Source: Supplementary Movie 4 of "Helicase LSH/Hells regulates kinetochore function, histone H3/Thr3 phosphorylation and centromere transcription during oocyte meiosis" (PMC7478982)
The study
The authors delete LSH in mouse oocytes, either throughout the animal or only in growing oocytes (Zp3-Cre), and examine centromeres, kinetochores and chromosome behaviour in meiosis.

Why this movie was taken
It is the wild-type control of a pair; the companion movie shows an LSH conditional knockout oocyte with H2B-RFP. The file number and the green signal fit the wild-type movie. A fully grown oocyte at the germinal vesicle stage was injected with mRNA for histone H2B-GFP (green, labels chromatin), held overnight in milrinone to block meiotic resumption, then washed into milrinone-free medium and matured in vitro. There is a single panel; the cell outline is not labelled. Confocal stacks (5 µm steps over 100 µm) were taken every 30 min for 16 h, which fits the 33 frames. The display is probably a maximum-intensity projection, but this is not stated for this file. No clock or scale bar is visible in the two frames seen.

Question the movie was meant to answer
How do the shape, position and distribution of the chromatin change during in vitro maturation of a wild-type oocyte, and when?

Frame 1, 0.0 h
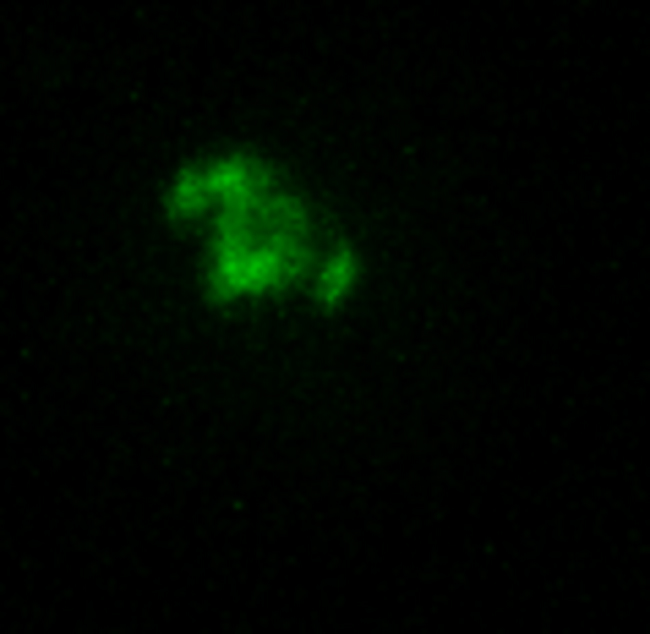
A fully grown mouse oocyte carries 20 bivalents, pairs of homologous chromosomes held together by crossovers and sister-chromatid cohesion, and it waits in prophase I inside a large nucleus, the germinal vesicle. High cAMP keeps CDK1 inactive; milrinone sustains this arrest by blocking the phosphodiesterase PDE3A. Once the drug is removed, cAMP falls and CDK1 normally dissolves the nuclear envelope. The chromosomes then condense, and a spindle without centrosomes gathers and aligns them. Actin carries that spindle to the cortex, where homologues separate, one set leaves in a small polar body, and the other arrests at metaphase II. This wild-type oocyte sets the normal timing and order against which loss of LSH, and the centromere defects it might cause, can be judged.

At the start, the chromatin is still in a prophase-like or very early resuming state. H2B-GFP marks an irregular, lobed mass with a dimmer interior and one smaller clump set apart, with no compact plate and no second chromosome set. The dimmer region may be where chromatin wraps the nucleolus, but 5 µm steps cannot resolve this or individual bivalents. The envelope is unlabelled, so I cannot say whether the germinal vesicle is intact. Faint H2B-GFP in the cytoplasm does show the oocyte itself as a dim disc, and the chromatin lies near its middle, about a fifth of a radius off centre in projection, well away from the visible edge.

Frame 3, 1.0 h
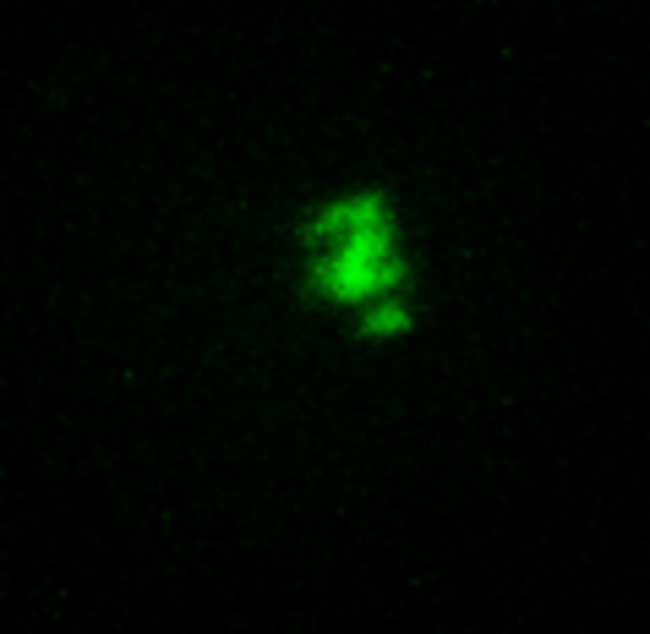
The oocyte has probably left prophase arrest, and its chromatin is condensing and drawing together. The first half hour brought little change beyond a small shift. By 1.0 h the H2B-GFP mass covers clearly less area and is brighter, as expected if the same histone is packed more densely, and the separate clump lies closer to it. This fits rising CDK1 activity driving condensin-dependent compaction. The dim centre of the mass is now crossed by bright chromatin, perhaps because the nucleolus is dispersing. In other mouse oocytes the germinal vesicle breaks down about 1–2 h after release, so the envelope may be failing now, but it is unlabelled.

The clump and main mass also shifted and turned together, by about a third of the oocyte's radius, while the faint cytoplasmic outline of the oocyte hardly moved. The nucleus therefore moved within the cell, or the oocyte rolled in place; drift does not explain it. A turn could account for some of the smaller outline, though less readily for the brightening. The chromosomes have not yet formed a plate, and nothing here shows spindle-driven movement.

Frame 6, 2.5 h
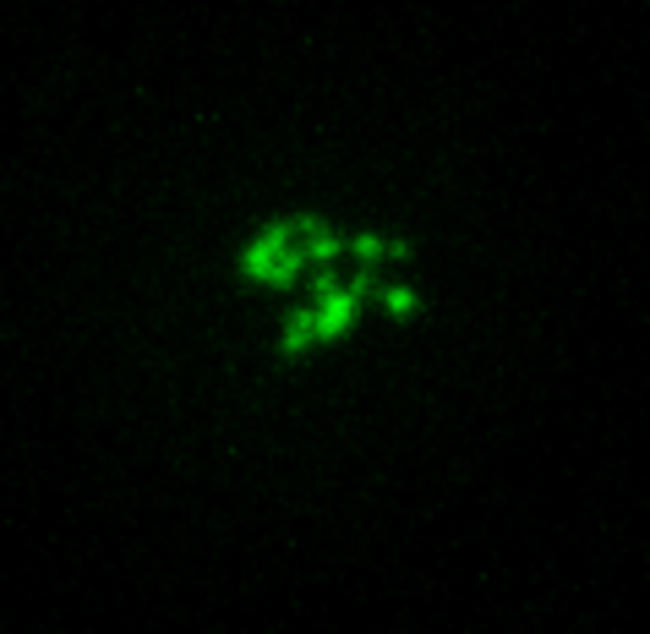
The oocyte has very probably passed germinal vesicle breakdown and entered early prometaphase I, with its condensed chromosomes now separating from one another. The drawing together noted at 1.0 h peaked at 1.5 h as a compact, rounded mass. Gaps opened by 2.0 h, and by 2.5 h the H2B-GFP chromatin had spread into discrete, sharper-edged clumps over a wider area. The smallest clumps may be single bivalents and the larger ones groups, though 5 µm steps cannot confirm this.

Compaction followed by dispersal argues against drift or rotation alone. In other mouse oocytes, microtubules nucleated around the chromosomes after envelope breakdown form a ball and push chromosome arms outward to its surface, which exposes kinetochores to microtubules. The arcs of chromatin around darker gaps could reflect that stage, but the spindle is unlabelled. Those gaps need not mark a nucleolus. The chromosomes have not aligned into a plate.

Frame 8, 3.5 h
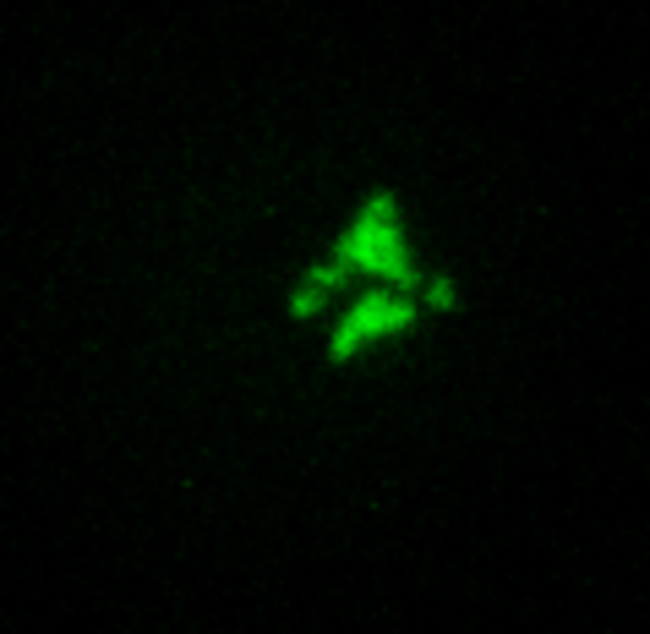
The oocyte is in prometaphase I, and its chromosomes have first spread to their widest extent and then begun to regroup. At 3.0 h the H2B-GFP chromatin formed about eight or nine separate clumps, fewer than 20 bivalents, so several must still hold more than one or overlap in depth. By 3.5 h most had gathered into two dense masses either side of a dark gap, with smaller clumps flanking them.

This reversal within half an hour suggests that spindle forces now act on the chromosomes. In other mouse oocytes, bivalents slide over the surface of the microtubule ball and form a belt around its equator as the spindle becomes bipolar, before stable end-on attachment. A belt viewed obliquely could give two masses around a hollow, but a turn of the whole array could also stack clumps in projection.

The two masses are unlikely to be segregated homologues: no plate preceded them, and anaphase I normally comes hours later.

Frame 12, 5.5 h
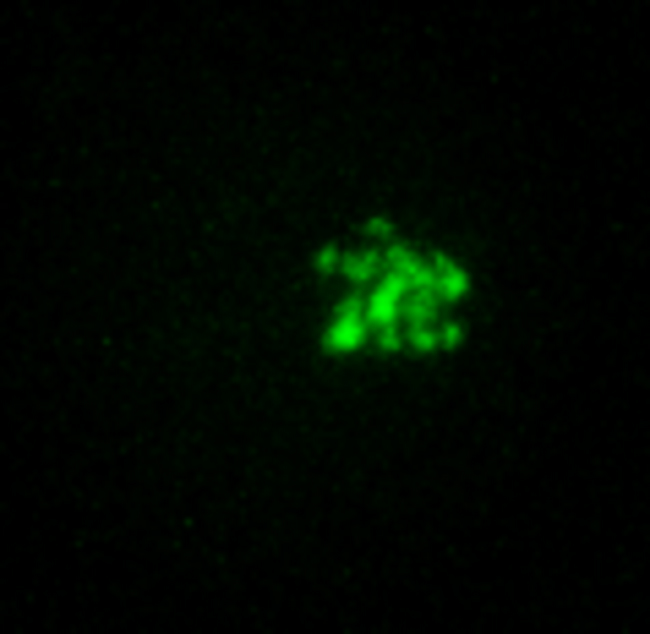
The oocyte stays in prometaphase I, with its bivalents still changing places and no stable alignment yet. The two dense masses had broken up by 4.0 h into a looped group with outlying clumps, and by 4.5 h into short rods and rounded bodies. This rules out segregated homologues and weakens my reading of 3.5 h as the start of lasting regrouping; it was a passing arrangement or an effect of viewing angle.

Since then the H2B-GFP chromatin has kept a similar overall spread while its pattern changed every half hour, and at 5.5 h it is a broad cluster with a few peripheral clumps. In other mouse oocytes, bivalents spend hours making and losing kinetochore attachments, with Aurora B/C helping to release faulty ones. That probably underlies this reshuffling, although rotation may contribute. A belt or plate seen face-on could also look broad, so partial alignment remains possible. The cluster shows no clear sustained migration.

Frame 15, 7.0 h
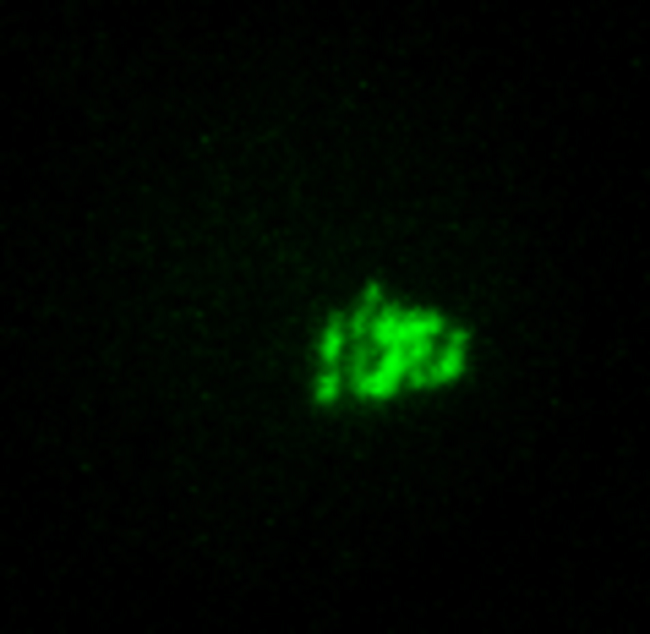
The oocyte is still in prometaphase I, but its bivalents may be coming under more consistent spindle tension, and the whole array has begun to move in one direction. At 6.0 h the H2B-GFP chromatin formed a rounded array of separate clumps. By 6.5 h many had become elongated and roughly parallel, and at 7.0 h the array is somewhat shorter in that direction and denser in the middle, with a row of chromatin still apart on one side. In other mouse oocytes, bivalents pulled toward opposite poles stretch along the spindle axis, which could produce such shared orientation. A tilting array or overlap in projection could mimic it, and no narrow plate has formed.

The array moved by about a third of its width in total. The dim cytoplasmic outline of the oocyte stayed nearly still, so the cell did not simply drift. Most of the movement runs around the cell centre, by roughly 30°, and only a little runs outward, so it may be the oocyte or the spindle turning, with at most the beginning of spindle migration toward the cortex. Homologues show no sign of separating.

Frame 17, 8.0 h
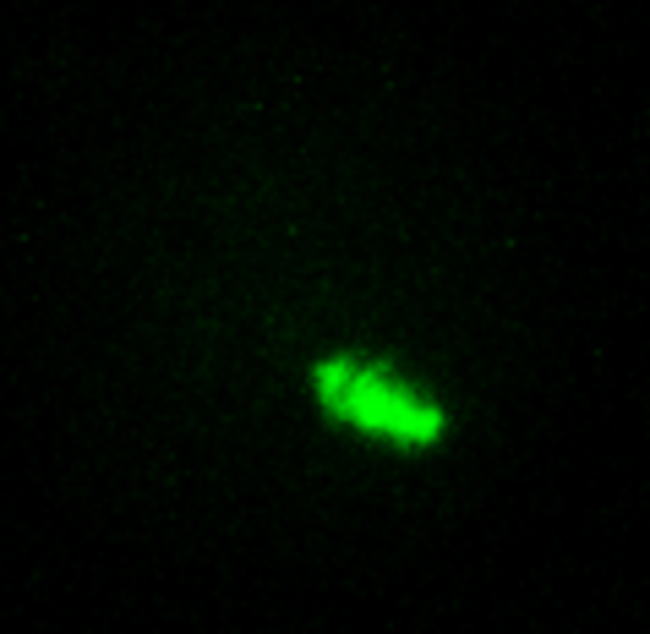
The oocyte has brought its bivalents together into what is probably a metaphase I plate seen nearly edge-on. The H2B-GFP array flattened into a band by 7.5 h, with rod-like clumps lying across it. By 8.0 h the gaps had mostly closed, leaving a brighter, denser bar about half as thick as it is long. Shortening along the clumps' own direction strengthens my 7.0 h reading that opposing kinetochore pulls had aligned the bivalents with the spindle axis. A broad array turning edge-on would also narrow and brighten, and the band did turn, so rotation may explain part of this.

The chromatin also moved by about a third of its length, and within the nearly stationary outline of the oocyte it came to lie about half a radius from the centre, up from about two-fifths. That fits spindle migration toward the cortex rather than drift of the cell, although a roll of the oocyte could change the projected distance. In other mouse oocytes actin usually moves the spindle pole-first (PMC6168559); here the presumed spindle axis, at right angles to the bar, points well away from the nearest edge, so the approach looks oblique. The chromatin remains one mass, so homologues have not visibly separated.

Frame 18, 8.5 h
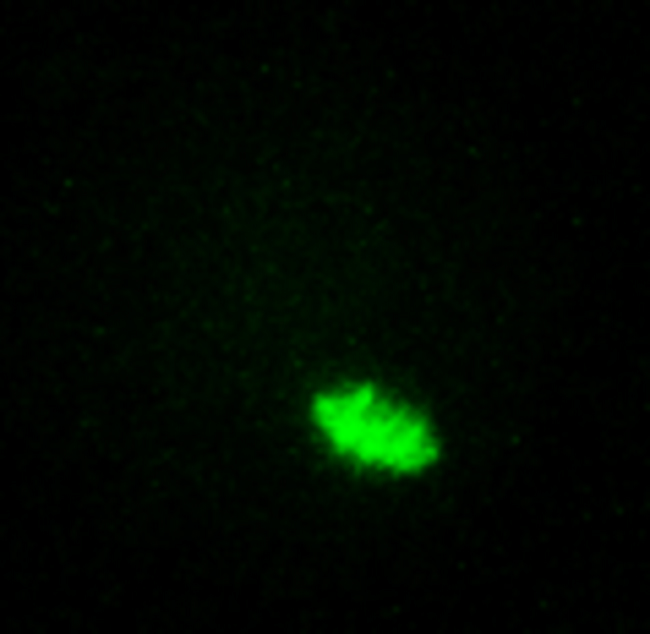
The oocyte is probably still in metaphase I, with its bivalents held under tension across a plate that has loosened slightly. The H2B-GFP bar kept nearly the same length and tilt but thickened by roughly a sixth, and parallel streaks now run across it, with one rod jutting from the trailing side. These streaks are probably bivalents stretched along the spindle axis, which supports opposing kinetochore pulls, though a small tilt of the plate would also widen its projection.

Stretching like this can come before anaphase I, and the timing is plausible, but no gap divides the chromatin into two sets, so separase need not yet have cleaved arm cohesin.

The plate advanced by about a fifth of its length and now lies nearly three-fifths of a radius from the oocyte's centre, while the faint outline of the cell barely moved. This continues the approach to the cortex and makes whole-cell drift an unlikely cause. The presumed spindle axis still lies obliquely to the nearest edge, so I cannot call the movement pole-first.

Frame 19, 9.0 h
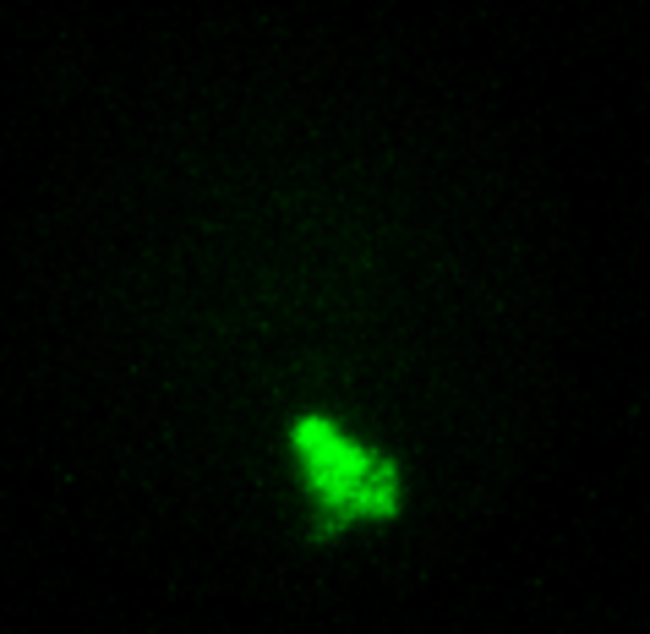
The oocyte's metaphase I plate has lost its even shape, and homologues may be starting to part, but anaphase I is not established. One end of the H2B-GFP chromatin stays compact and bright, while the other fans out roughly along the presumed spindle axis to about a third more than the former plate thickness, with dimmer streaks and a faint tail on the leading side. If the APC/C has activated separase, cleavage of arm cohesin would let homologues slide apart, and an oblique view could make this look one-sided. Still, no clear gap separates two sets, and a tilting plate, or movement while the 5 µm steps were collected, could give the same wedge.

The chromatin has also come close to the cortex. Its centre now lies nearly two-thirds of a radius from the middle of the oocyte and its leading edge about nine-tenths, while the faint cell outline shifted only slightly, so this is mainly movement within the cell. The plate turned by about 20° and moved around the cell centre by a similar angle, which suggests the oocyte or spindle also turned; that turn alone would not carry chromatin outward. The spindle axis still appears oblique to the nearest edge. The cell outline shows no bulge, and no polar body chromatin is visible yet.

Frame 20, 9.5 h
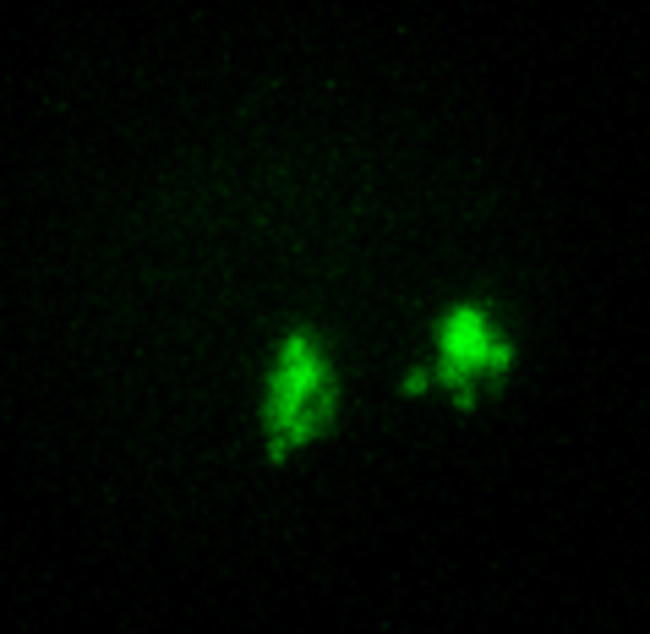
The oocyte has gone through anaphase I, its homologues parting into two sets within this half hour. Two H2B-GFP masses of similar total signal now lie apart, their centres more than a former plate length from each other, with no continuous bridge visible. APC/C activation has presumably removed securin and cyclin B1, letting separase cut arm cohesin; in other oocytes, shugoshin-PP2A protects centromeric cohesin in meiosis I, keeping sister chromatids paired. The wedge at 9.0 h may have been early separation.

One set is an elongated, dimmer array well inside the cell. The other is brighter and more compact and lies beside the cell edge, so it is probably the set about to enter the polar body, although the faint cytoplasmic outline shows no clear bulge yet. A small clump trails from this outer set toward its partner. It holds about a twentieth of the set's signal, roughly one dyad's worth, so it may be a lagging chromosome, or one projected from another depth.

The midpoint between the sets moved back against the earlier advance, and the axis turned. The oocyte outline drifted the same way, but by less than half as much, so turning of the oocyte or spindle must account for the rest. Both sets together remain strongly off centre.

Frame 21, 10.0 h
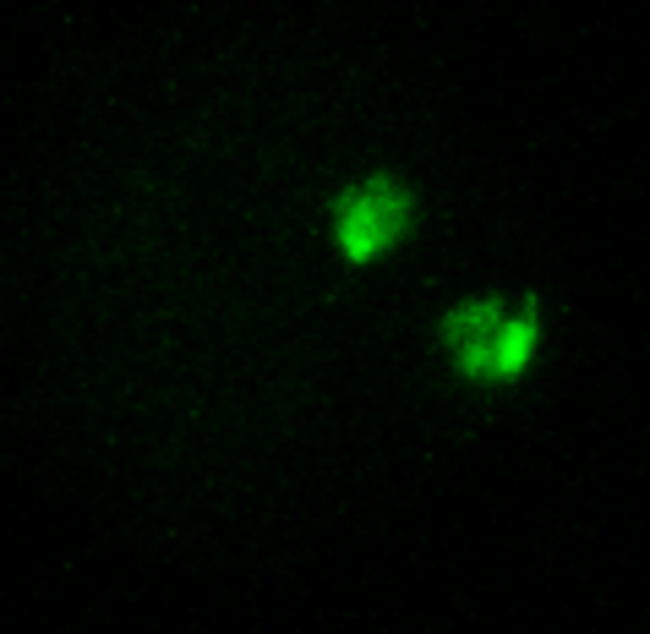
The oocyte has completed homologue separation and is extruding its first polar body, in late anaphase or telophase I. One H2B-GFP set now sits at the edge of the oocyte's faint cytoplasmic outline, which bulges around it, while the other stays well inside the cell. The outer set, the one that carried the trailing clump at 9.5 h, is therefore entering the polar body, and the inner set stays in the egg. In other mouse oocytes, falling CDK1 activity triggers an actin-driven push of the anaphase spindle into the cortex, which makes the membrane protrude (PMC6168559).

The centre-to-centre spacing barely changed, so most visible separation occurred before 9.5 h, although tilt in depth could hide more. The small clump is no longer separate. A lagging chromosome may have rejoined its set, or the new angle may hide it.

Both sets now look rounder. The polar body set has a dense bar beside looser, dimmer chromatin, perhaps overlapping dyads. The axis between the sets turned by nearly 60° while the cell outline moved little, so the oocyte turned, or cytokinesis swung the spindle as the outer set was pushed out.

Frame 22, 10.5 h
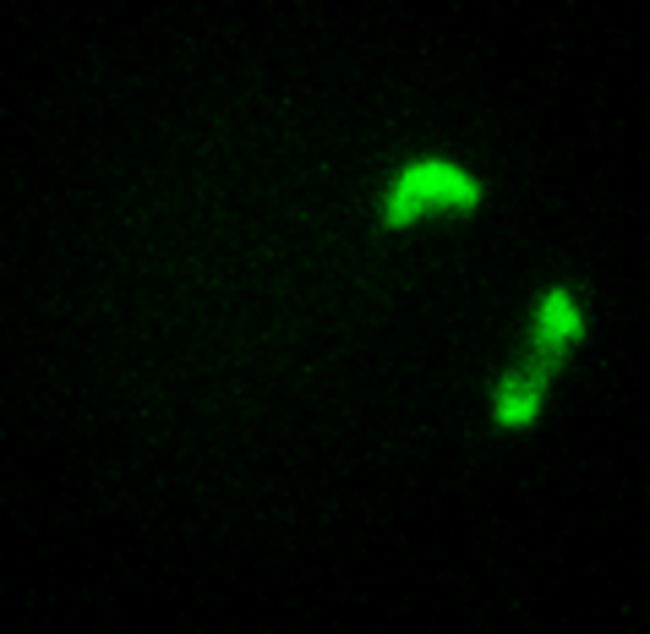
The egg is passing between the two meiotic divisions, with its chromosomes gathered tightly and still condensed, while the first polar body holds the other set outside it. The set inside the egg has become a bright, dense, smooth crescent, concave toward its partner. In other mouse oocytes, chromosomes are most closely gathered in a brief interkinesis that begins about 40 min after anaphase onset and lasts about another 40 min (PMC6680117), which suits this moment. The set does not loosen into a round nucleus, as expected if CDK1 and Mos–MAPK block interphase.

The other set lies at the very edge of the egg's cytoplasm, beyond a dark gap, so it is in the polar body. It is now a bar about half again as long as before, with bright ends and a thin, dim middle. The bar could be a ring of dyads seen edge-on, or two groups not gathered together; because it is in the polar body, it is not an early metaphase II plate of the egg.

Because both sets flattened together, the rounder shapes at 10.0 h may partly have been more face-on views. Their spacing grew by under a fifth and the axis turned slightly, which tilt or further outward movement of the polar body could explain.

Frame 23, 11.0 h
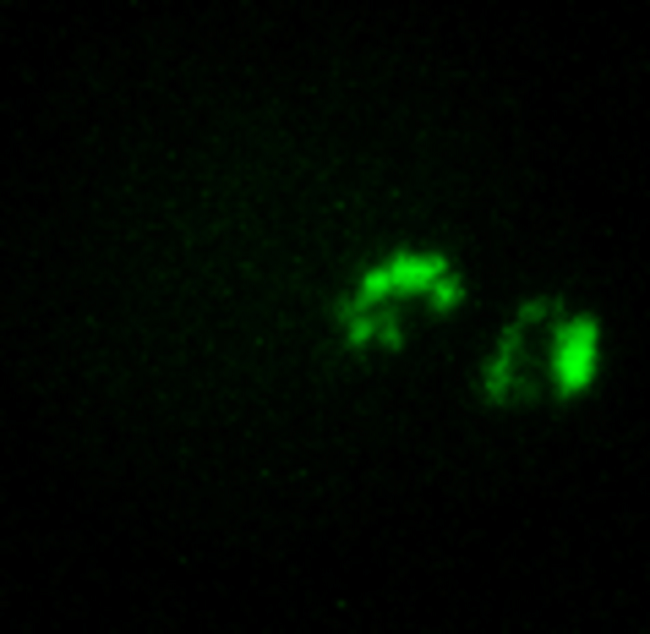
The egg is probably in early prometaphase II, with its dyads loosening from the tight group while new spindle microtubules begin to capture them. The crescent of H2B-GFP chromatin inside the egg has opened into a longer, dimmer, hooked arc of separate clumps, which are probably single dyads or small groups. In other mouse oocytes, such individualization of chromosomes marks the start of prometaphase II, about 80 min after anaphase onset (PMC6680117), close to the interval here.

The polar body set, still beyond the edge of the egg's cytoplasm, has become a bright, compact bar beside a faint, broken loop around a dark centre. This supports my reading of the 10.5 h bar as a ring seen nearly edge-on. In other mouse oocytes, chromosomes leave anaphase I as curved or ring-like groups. The bright side of the loop could be dyads overlapping in depth, and the faint side could lie between 5 µm steps. Sister separation is unlikely, given the unequal halves and linking strands.

The arc moved closer to its partner, shortening their spacing by about an eighth. Since the sets now lie in separate cells, tilt or rotation probably explains this.

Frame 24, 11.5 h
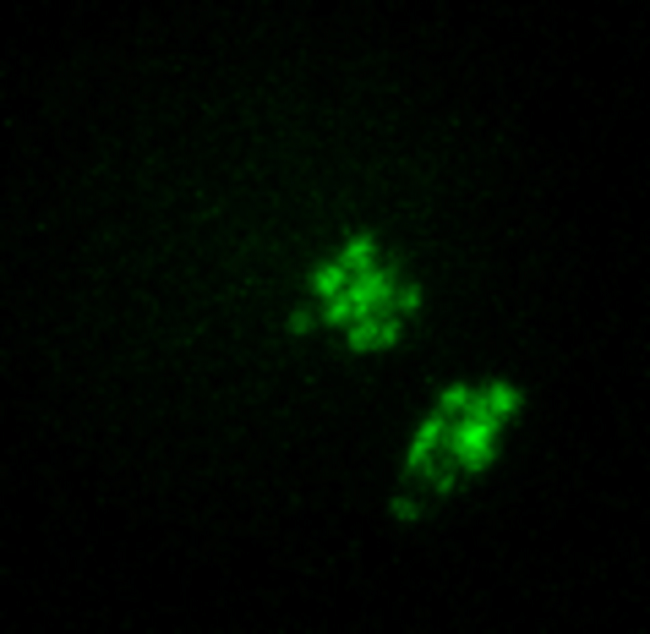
The egg is probably still in prometaphase II, with dyads spread out and not yet held on a stable plate. The hooked arc of H2B-GFP chromatin inside it has become a rounded cluster of many separate clumps with no open centre, and a small one lies apart. This is the widest spread of the egg's set since anaphase, as expected while dyads move over the new spindle. The polar body set has lost its compact bright bar and is now an elongated cluster around a few dim gaps, with a faint clump beyond one end, so that bar was overlap in depth or a passing grouping.

New kinetochore–microtubule contacts probably move the egg's dyads, but the axis between the sets also turned by about 30°, so a more face-on view could explain much of the opening. The outlying clump beside the egg's cluster may be an unaligned dyad.

Spacing hardly changed from 11.0 h. Both sets remain condensed and equally clumpy, so chromatin texture does not yet tell egg from polar body; position does, because one set still lies at the margin of the faint cytoplasmic disc and the other well inside it.

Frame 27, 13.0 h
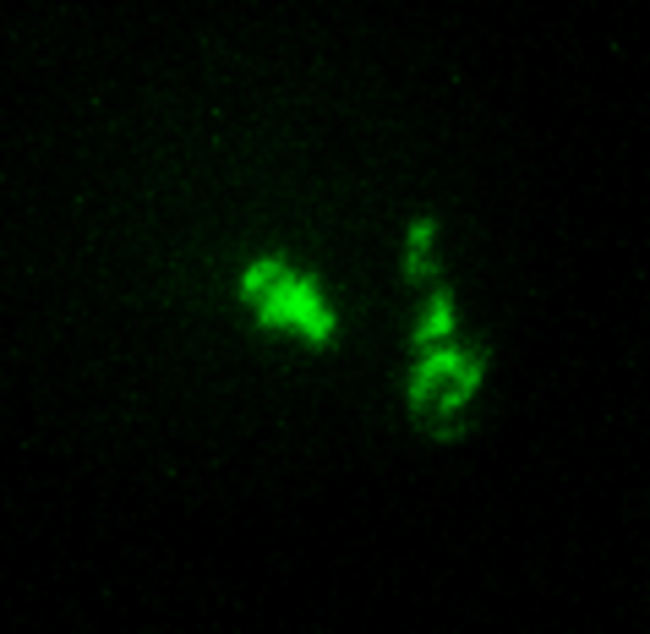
The egg has probably gathered its chromosomes onto a metaphase II plate, while the set in the polar body has lost its order. The rounded cluster of dyads inside the egg drew into a denser core by 12.0 h, became a band by 12.5 h and is now a compact H2B-GFP bar. A faint extension at one end, seen only at 12.5 h, may have been a dyad aligning late. Bipolar kinetochore attachment probably drives this gathering, although a cluster turning edge-on would narrow too. The plate forms about 3.5–4 h after homologues parted. Seen in projection it lies about a third of a radius from the cell centre, so if its spindle is beneath the cortex, as is usual, it must lie toward the top or bottom of the egg.

The polar body set, at the rim of the egg's faint cytoplasmic disc, briefly compacted at 12.0 h, then split into two lobes, and is now a ring, a bright wedge and a detached clump strung over a greater length. In other mouse oocytes, the first polar body deteriorates (PMC6680117), and its chromosomes often scatter without a stable spindle, which probably happens here. The pair's axis also turned by about 35°, so rotation contributes.

